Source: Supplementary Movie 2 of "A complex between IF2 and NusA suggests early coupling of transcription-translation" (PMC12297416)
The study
The authors track single molecules of initiation factors and initiator tRNA in living, growing Escherichia coli, to measure how they move and bind inside the cell.

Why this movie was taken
It is example raw data for IF2α, the longest form of initiation factor 2. Wild-type cells carry a plasmid making a few copies of HaloTag-IF2α, labelled with the dye JFX549, beside the normal unlabelled protein. The cells form a mini-colony on an agarose pad at 37 °C. Top panel: fluorescence (546 nm laser, 3 ms pulse per 5 ms camera exposure); bright spots are labelled molecules. Middle: phase contrast image of the cells, used to find their outlines. Bottom: fluorescence with cell outlines (orange) and computed trajectories, coloured by a two-state diffusion model: cyan slow, magenta fast. Trajectories are built only once a cell has no more than one detected spot. 491 frames; no clock or scale bar is visible in the frames supplied.

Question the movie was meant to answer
How do single IF2α molecules move within living cells, and does their motion change over time?

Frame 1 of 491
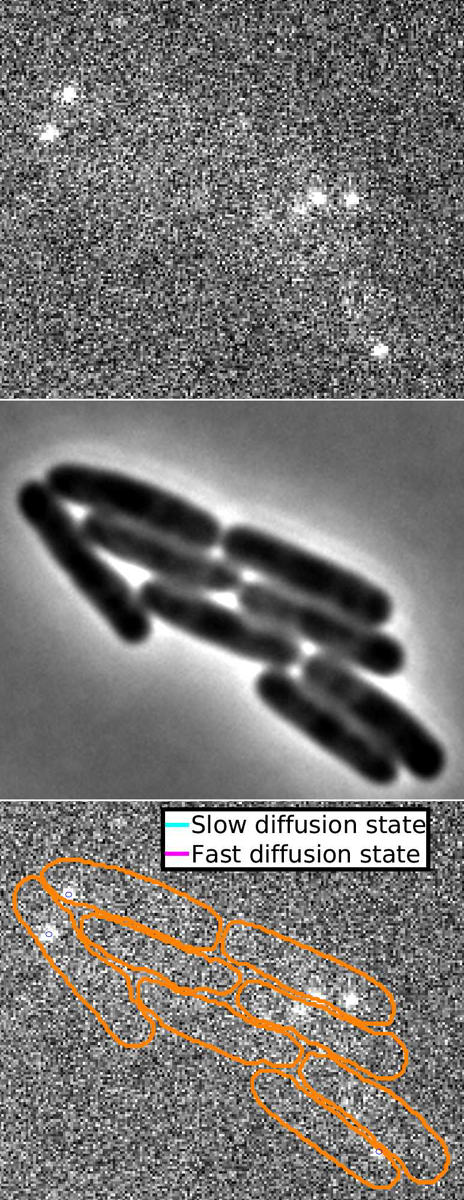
These are eight rod-shaped *E. coli* cells packed end to end and side by side in a growing mini-colony, where ribosomes must constantly begin new proteins. IF2 is a GTPase that works on the small (30S) subunit: it helps position initiator fMet-tRNA at the start codon, speeds joining of the 50S subunit, then hydrolyses GTP and leaves. An IF2α molecule should therefore alternate between free diffusion through the cytoplasm and slow travel on the far heavier ribosomal particles. The experiment asks whether single molecules show these switches, and for how long each state lasts. Unlabelled IF2 remains present, so the few HaloTag copies act as tracers.

At this moment several labelled molecules are already emitting. Compact spots in the two leftmost cells, one each, are marked as detected, while three spots lie close together in and along the border of two neighbouring cells on the opposite side of the colony, and another lies among the end-most pair. A molecule that stays compact through a 3 ms pulse has moved little, which hints at binding; the dimmer, more spread spot may be moving faster or lie out of focus. No trajectory exists yet, so neither state can be assigned.

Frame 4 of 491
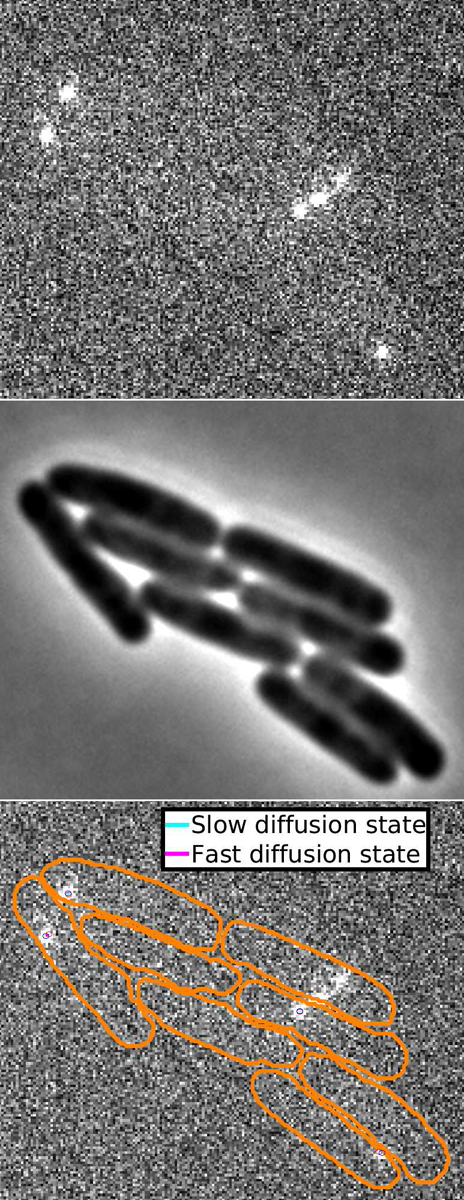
Within about 15 ms, IF2α molecules in the same colony are already moving in very different ways, as expected if some are carried on ribosomal particles and others diffuse freely. In the cell holding two labelled molecules, one stays almost in place while its partner shifts by roughly a third to half a cell width between exposures, ending as an elongated smear near the far side of the cell. That mobile molecule is probably off the ribosome. It looked compact at first, so the earlier hint that compactness means binding was too strong: persistence over several exposures is better evidence.

The molecules in the two leftmost cells and the end-most pair barely move, consistent with binding to 30S subunits or initiation complexes. In the neighbouring cell, the dim, spread spot sharpens nearly in place and is now detected; it may have slowed or come into focus. No trajectory is discernible yet, and the two-molecule cell cannot be tracked until one bleaches.

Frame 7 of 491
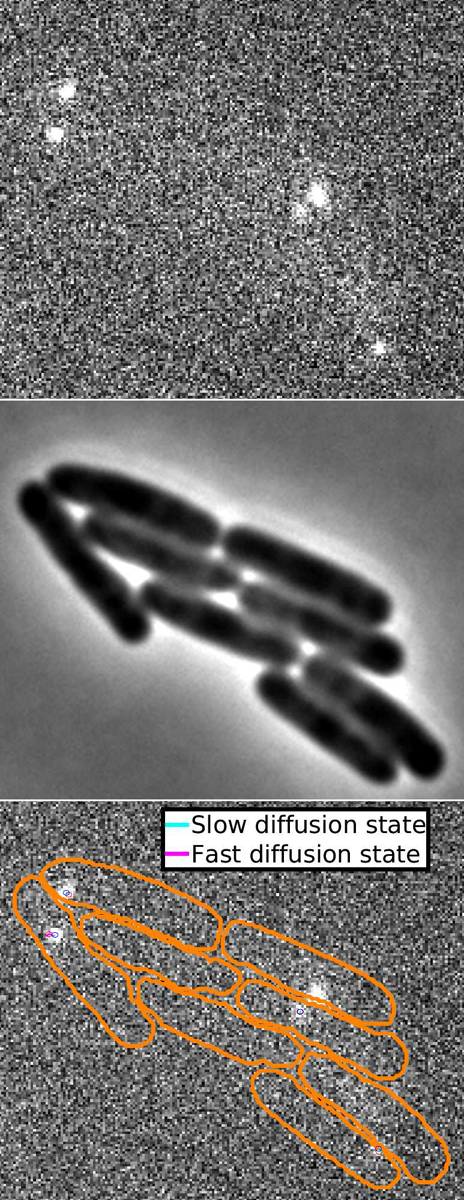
The mobile IF2α molecule in the two-molecule cell is still exploring the cytoplasm. Over about 15 ms it returns from the far side in successive short steps until its image merges with that of its near-stationary partner. This is probably a chance overlap of two molecules closer than the optical resolution, not IF2 pairing. The merged spot does not mean one dye has bleached, and the cell still carries no detection mark.

In the outermost left cell, IF2α drifts inward by about a sixth of a cell width, and a short fast-state segment is now discernible. This weakens my reading of that molecule as ribosome-bound: a freely diffusing factor can take several small steps by chance, so the state must be judged over many steps. IF2α in the adjacent left cell and in the neighbour of the two-molecule cell holds its position, still consistent with 30S binding. The latter dims at the end, perhaps by leaving focus or through dye fluctuation.

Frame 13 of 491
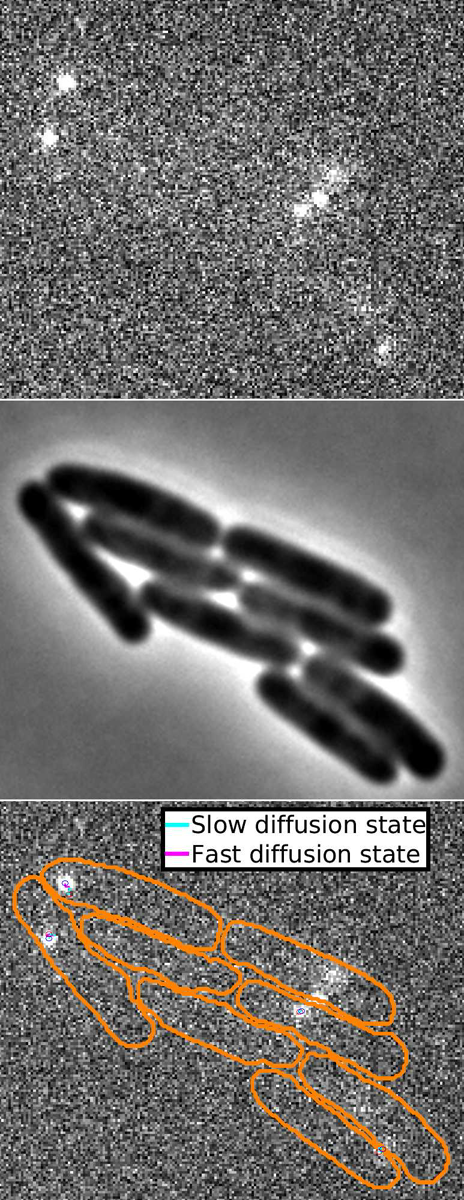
The two IF2α molecules that overlapped have separated again, supporting a chance encounter rather than pairing and confirming that neither dye had bleached. Over about 30 ms, one stays almost fixed near the cell border, as expected if it rides a 30S subunit or initiation complex. The other crosses back toward the far side. Its image stays compact for three or four exposures, yet it keeps stepping by up to about a quarter of a cell width per 5 ms, then blurs into a dim, broad patch. It is therefore probably unbound throughout: the short pulse can keep a diffusing molecule sharp, so compactness alone is not binding. With two molecules present, the cell still goes untracked.

In the neighbouring cell, IF2α becomes bright and compact again in nearly the same place, so its earlier dimming was a passing fluctuation, not departure. The molecules in the two leftmost cells make only small shifts, so binding remains plausible for both, despite the earlier fast-state segment in the outermost cell.

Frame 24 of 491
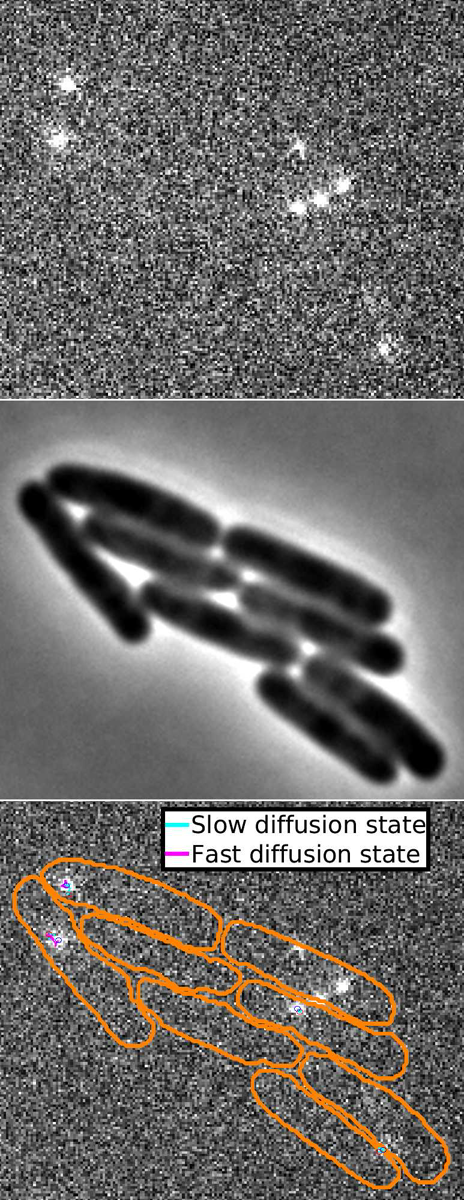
Over about 55 ms, IF2α shows both behaviours expected of a factor cycling on and off ribosomal particles. In the untracked cell, one molecule holds its place near the border, as it has since the start (about 115 ms), which strengthens the case that it is bound to a 30S subunit or initiation complex. Beside it, fluorescence stays a dim, shifting haze until a compact spot appears on the far side. This could be a diffusing molecule that has just bound, but one sharp exposure could also be a chance pause or a return to focus. A third spot now appears farther along the same cell, so my count of two molecules was too low; the extra one may have been fast, out of focus or in a dark state.

In the outermost left cell, IF2α blurs, then sharpens farther inward with a fast-state track, making continuous binding there unlikely. The molecules in the neighbouring cell and the end-most pair remain nearly fixed, consistent with binding.

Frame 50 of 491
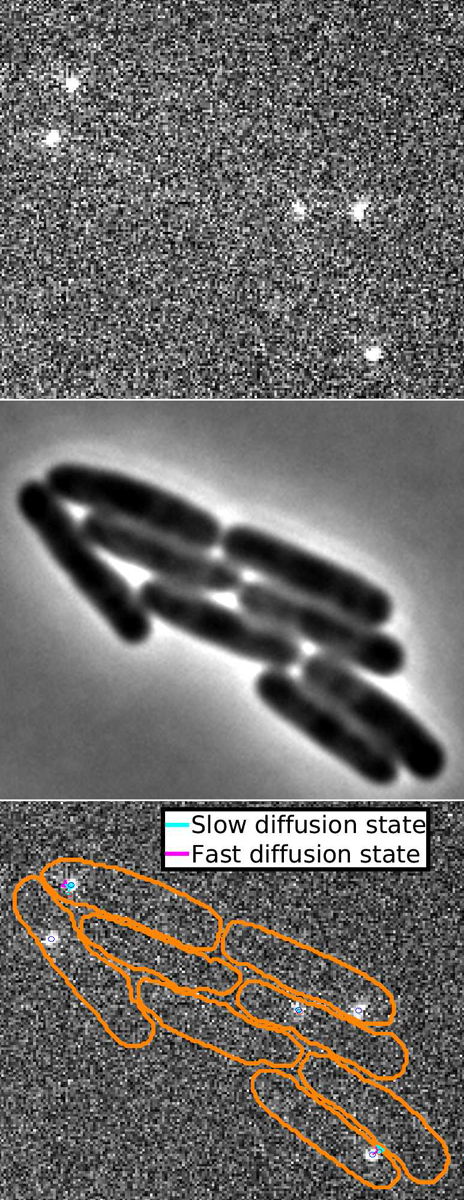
IF2α keeps cycling between long, nearly immobile episodes and rapid excursions. In the formerly three-molecule cell, the third spot goes dark about 20 ms into this interval, and the molecule near the border stays put until about 190 ms from the start, then vanishes. Each loss lowers the whole cell's light by roughly one molecule's worth. Release would only spread that light, so bleaching is the better explanation for both. One mobile molecule apparently remains: it rests near the far side for about 45 ms, blurs into haze, then sharpens across the cell near the border. That fits binding, release and possible rebinding. It is now detected, so tracking can begin.

In the outermost left cell, IF2α turns hazy for nearly 90 ms but, for the first 45 ms of that, stays within about a fifth of a cell width. Leaving focus explains this better than fast diffusion, so it may be slow for part of the time. The neighbouring cell's molecule has held its site for about 245 ms, strengthening a ribosome-bound reading. In the end-most pair, IF2α shifts about a fifth of a cell width late on, with a fast-state segment, so it may have just been released.

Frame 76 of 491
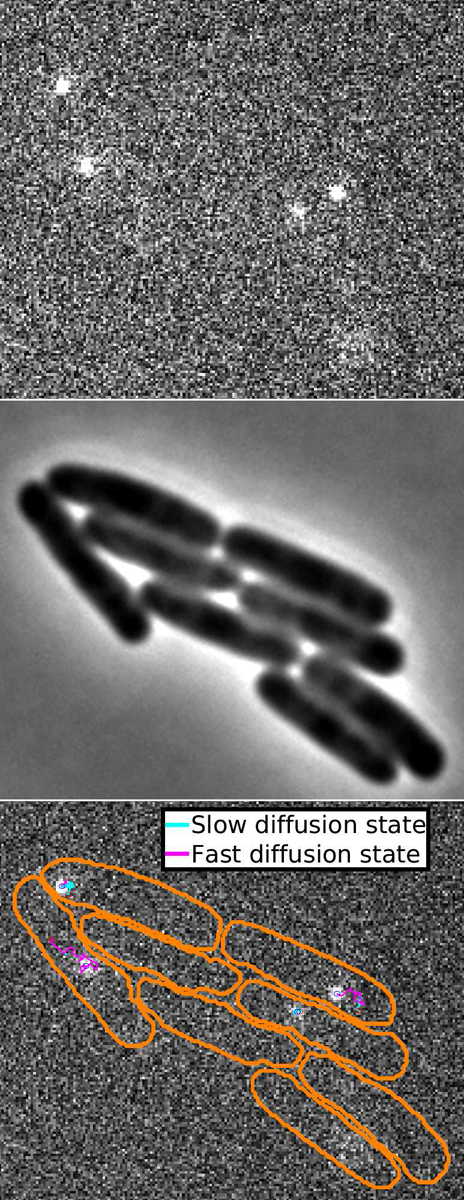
IF2α molecules switch behaviour in both directions over these 130 ms, as expected of a factor cycling on and off ribosomal particles. In the formerly three-molecule cell, now tracked, IF2α stays close to one site for at least about 65 ms with a slow-state track. It then moves about half a cell width away from the pole within about 20 ms on a fast-state track, so probable binding is followed by release.

In the end-most pair, IF2α moves inward on a fast-state track, lingers compactly for at least 20 ms, then spreads into haze and loses its track. This supports the earlier hint of release, though defocus could add to the blur.

The outermost left cell's molecule travels about a cell width along the cell in small steps, probably mostly unbound even though it looks sharp. Its neighbour stays near the pole. The middle cell's IF2α has now kept its site for about 375 ms, consistent with a prolonged ribosome-bound state or repeated local rebinding.

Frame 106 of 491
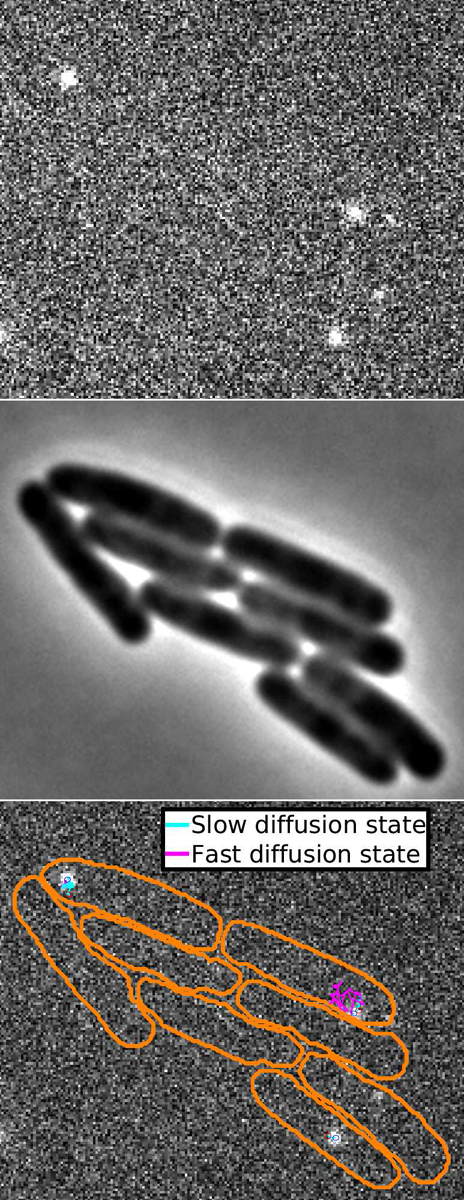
IF2α in the outermost left cell stops drifting and holds one site for about 110 ms, while slow-state segments join its track. That is consistent with new ribosomal binding after its wandering. It vanishes with its track about 525 ms after the start. The longest-held molecule, in the middle cell, disappears at about 405–410 ms. Both losses take roughly one molecule's light out of the whole cell at once. Release would only spread the light, so bleaching is likely and both binding times are minimum estimates.

In one end-most cell, IF2α is a haze that shifts about half a cell width along the cell, away from the pole, before ending compact and detected. The cell's total light stays level throughout, so this is one molecule moving and changing focus, not a new arrival. A dim spot also appears in its neighbour.

IF2α in the formerly three-molecule cell roams over about two-thirds of a cell width on a folded fast-state track, spreading as fast as in other fast episodes, then reaches the border with the neighbouring cell. The molecule near the pole of the other left cell keeps its slow-state track, supporting prolonged binding.

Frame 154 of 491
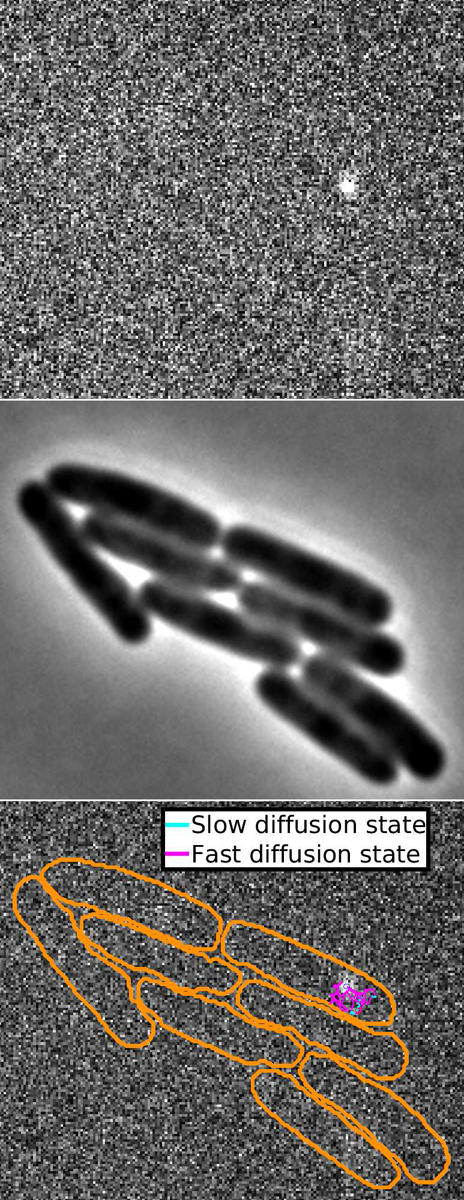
IF2α shows two clear holds followed by fast excursions, as expected of binding and release. In the formerly three-molecule cell, IF2α stays fixed at the border with its neighbour for about 115 ms, jittering no more than the long-held middle-cell molecule did, and a few slow-state segments join its track. It then ranges over about two-thirds of a cell width in fast-state steps and ends on the opposite side.

In the end-most pair, IF2α holds its site for roughly 125 ms on a mostly slow-state track. It then moves about half a cell width toward the pole with fast-state steps and loses its track. A patch near the shared border follows; this cell's total light is unchanged, so it is probably the same molecule, still unbleached.

IF2α near the pole of the left cell shifts slightly inward, gains some fast-state track, then disappears about 615 ms from the start as the cell loses one molecule's light, so bleaching is likely and its long slow episode is a minimum binding time. About 120 ms later, near the other end of the same cell, a label flashes up for about 20 ms, blurred and moving fast. This is either a second IF2α or the same dye back from a dark state.

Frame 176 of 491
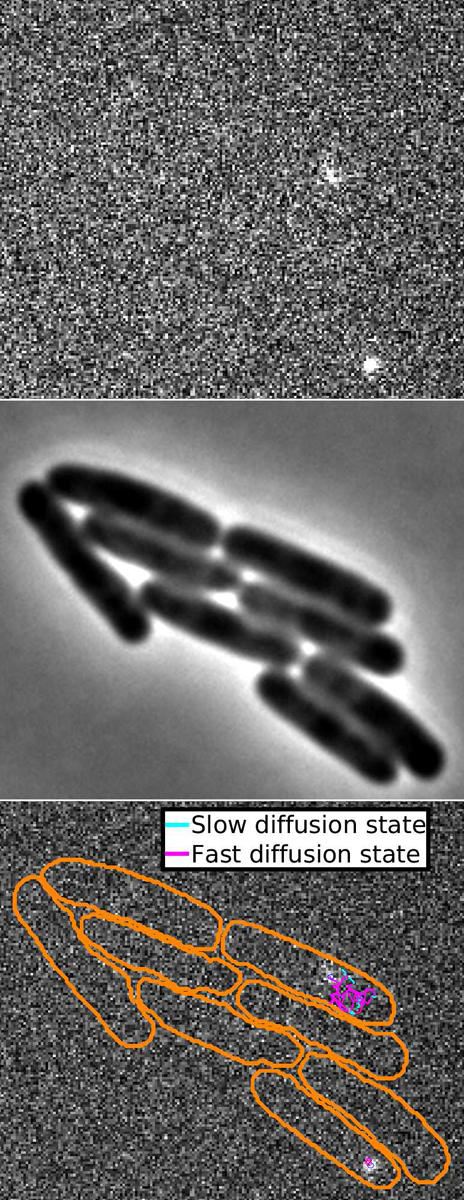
IF2α in the formerly three-molecule cell makes another short stop on a ribosome-like timescale. It drifts slowly along the far side of the cell, steps about a fifth of a cell width, then stays almost fixed near the outer edge for about 45 ms, and short slow-state segments join its track. It then spreads and shifts roughly a third of a cell width. That fits a brief ribosome visit followed by release, repeating its earlier pattern, although slow local diffusion remains possible.

In one cell of the end-most pair, IF2α is haze, sharpens partly for about 25 ms near the middle of its earlier range, fades, then reappears about half a cell width nearer the outer pole, bright, compact and detected by the end. Its new track is fast-state, and the changes in sharpness may be focus, so binding is only a possibility.

In the left cell whose long-held label had been lost, a label flashes again about 35–50 ms into this interval. It crosses about half a cell width in 10 ms and fades untracked, as a fast, unbound IF2α would.

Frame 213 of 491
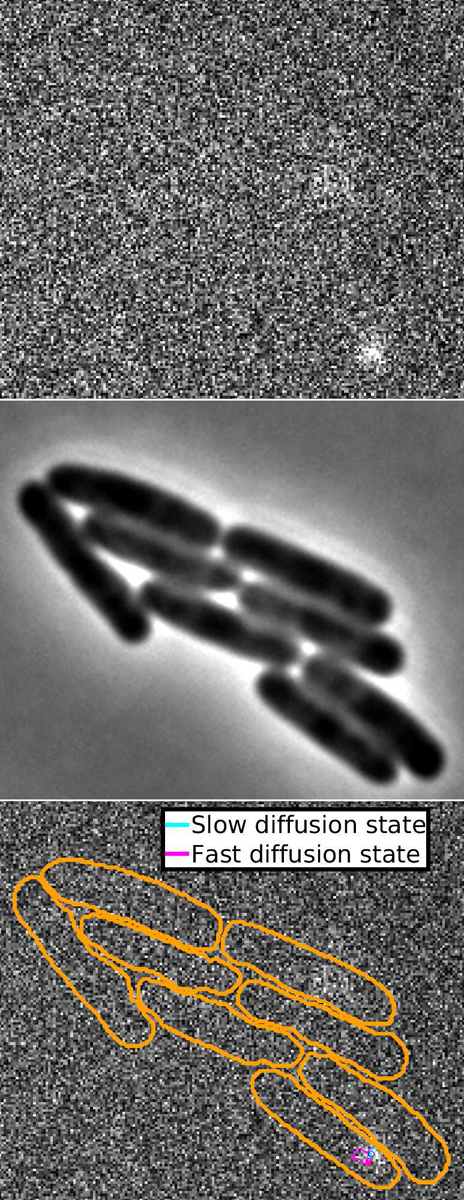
One labelled IF2α settles into a firm hold while the other keeps exploring. In the end-most cell, IF2α first moves over about half a cell width in fast-state steps. From about 55 ms it stays within about a tenth of a cell width for roughly 95 ms, and slow-state segments join its track, so capture by a ribosomal particle is now well supported. It then shifts by about a fifth of a cell width near the same site and blurs at the end while still tracked. In other work over 90% of 30S subunits are engaged in translation and free ones diffuse several-fold faster [PMC8986856], so a hold this still fits a complex on mRNA better than a free 30S subunit.

In the formerly three-molecule cell, IF2α roams over about three-quarters of a cell width along the cell and more than half across it, mostly on a fast-state track. It stops only briefly, for about 30 ms near the border with its neighbour. In the last exposure it spreads into faint haze and loses its track, as fast motion or leaving focus would both produce.

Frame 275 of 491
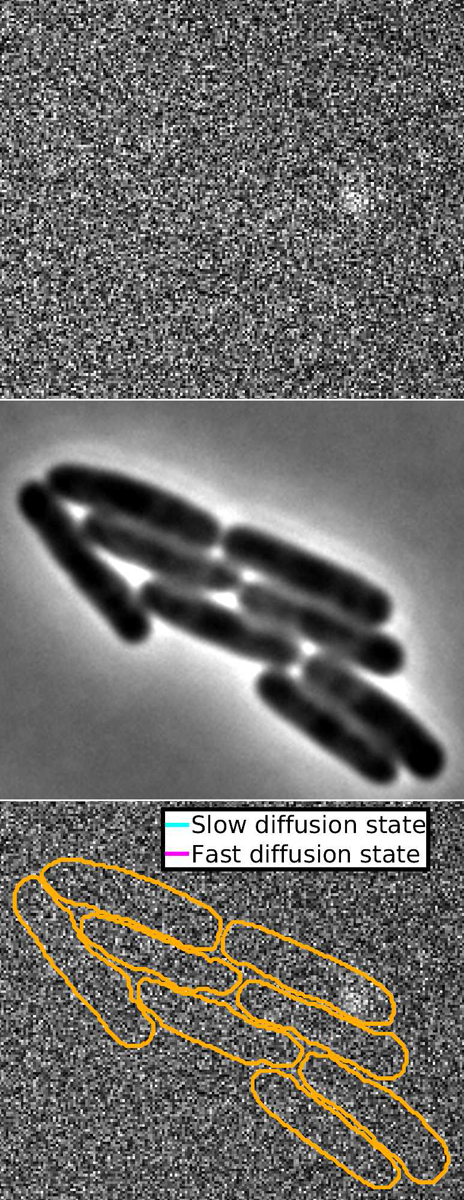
IF2α can stay local while out of focus, so lost sharpness is not the same as release. In the end-most cell, the held molecule blurs and loses its track within about 20 ms, yet its haze hovers over the same area near the outer pole for about 280 ms. A fast-state molecule spreads nearly half a cell width in 40 ms, so this one was probably slow, perhaps still bound, and merely out of focus; confinement by the pole may contribute. The cell's total light stays level, then drops in one step about 300 ms into the interval, so bleaching explains the final loss.

In the formerly three-molecule cell, IF2α first spreads into haze, then hovers near the border with the neighbouring cell for about 75 ms, sharp only briefly, which may be another slow spell partly out of focus. It then moves in fast-state steps and settles near the opposite edge for about 35 ms, with a small slow-state segment, before it dims and shifts back. That short stop could be a brief ribosomal contact, but it is too short to count as stable binding.

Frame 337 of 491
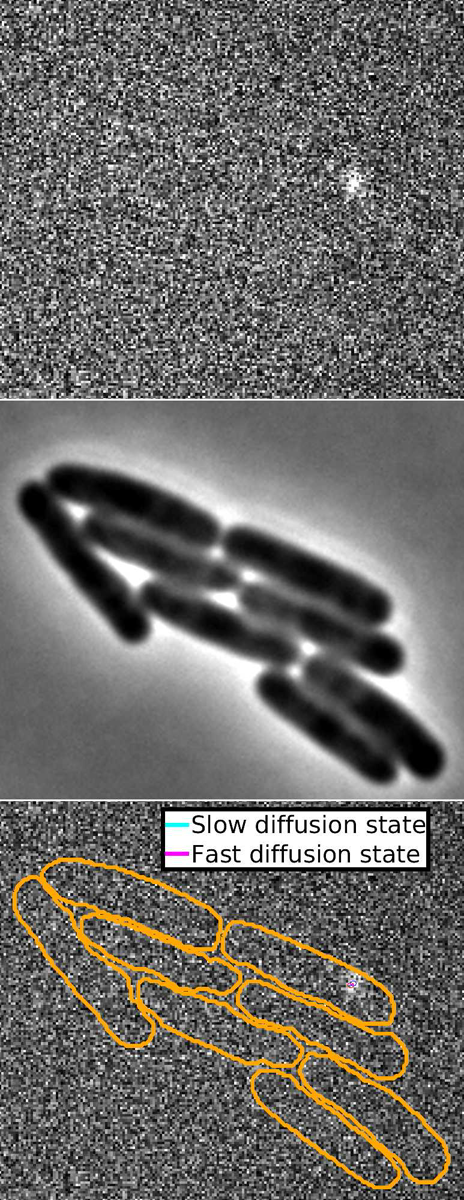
The last visible IF2α molecule, in the formerly three-molecule cell, passes from fast motion into a slow episode and back, as expected if it finds a 30S subunit and later leaves. It sharpens within about 10 ms at the end of a short fast-state track. It then stays within roughly a quarter of a cell width for about 260 ms, its longest hold so far, and slow-state segments join the track after about 50 ms. Ribosomal binding is again well supported. From about 80 ms its image broadens and the track breaks, but its place does not change, so it has probably shifted in depth rather than been released; a second, short slow-state track appears near the end of the hold. Repeated short visits at one site remain possible.

In the last 40 ms IF2α leaves, moving nearly half a cell width within about 20 ms, and a short fast-state track begins by the end, which suggests release. No label is discernible in the end-most cell.

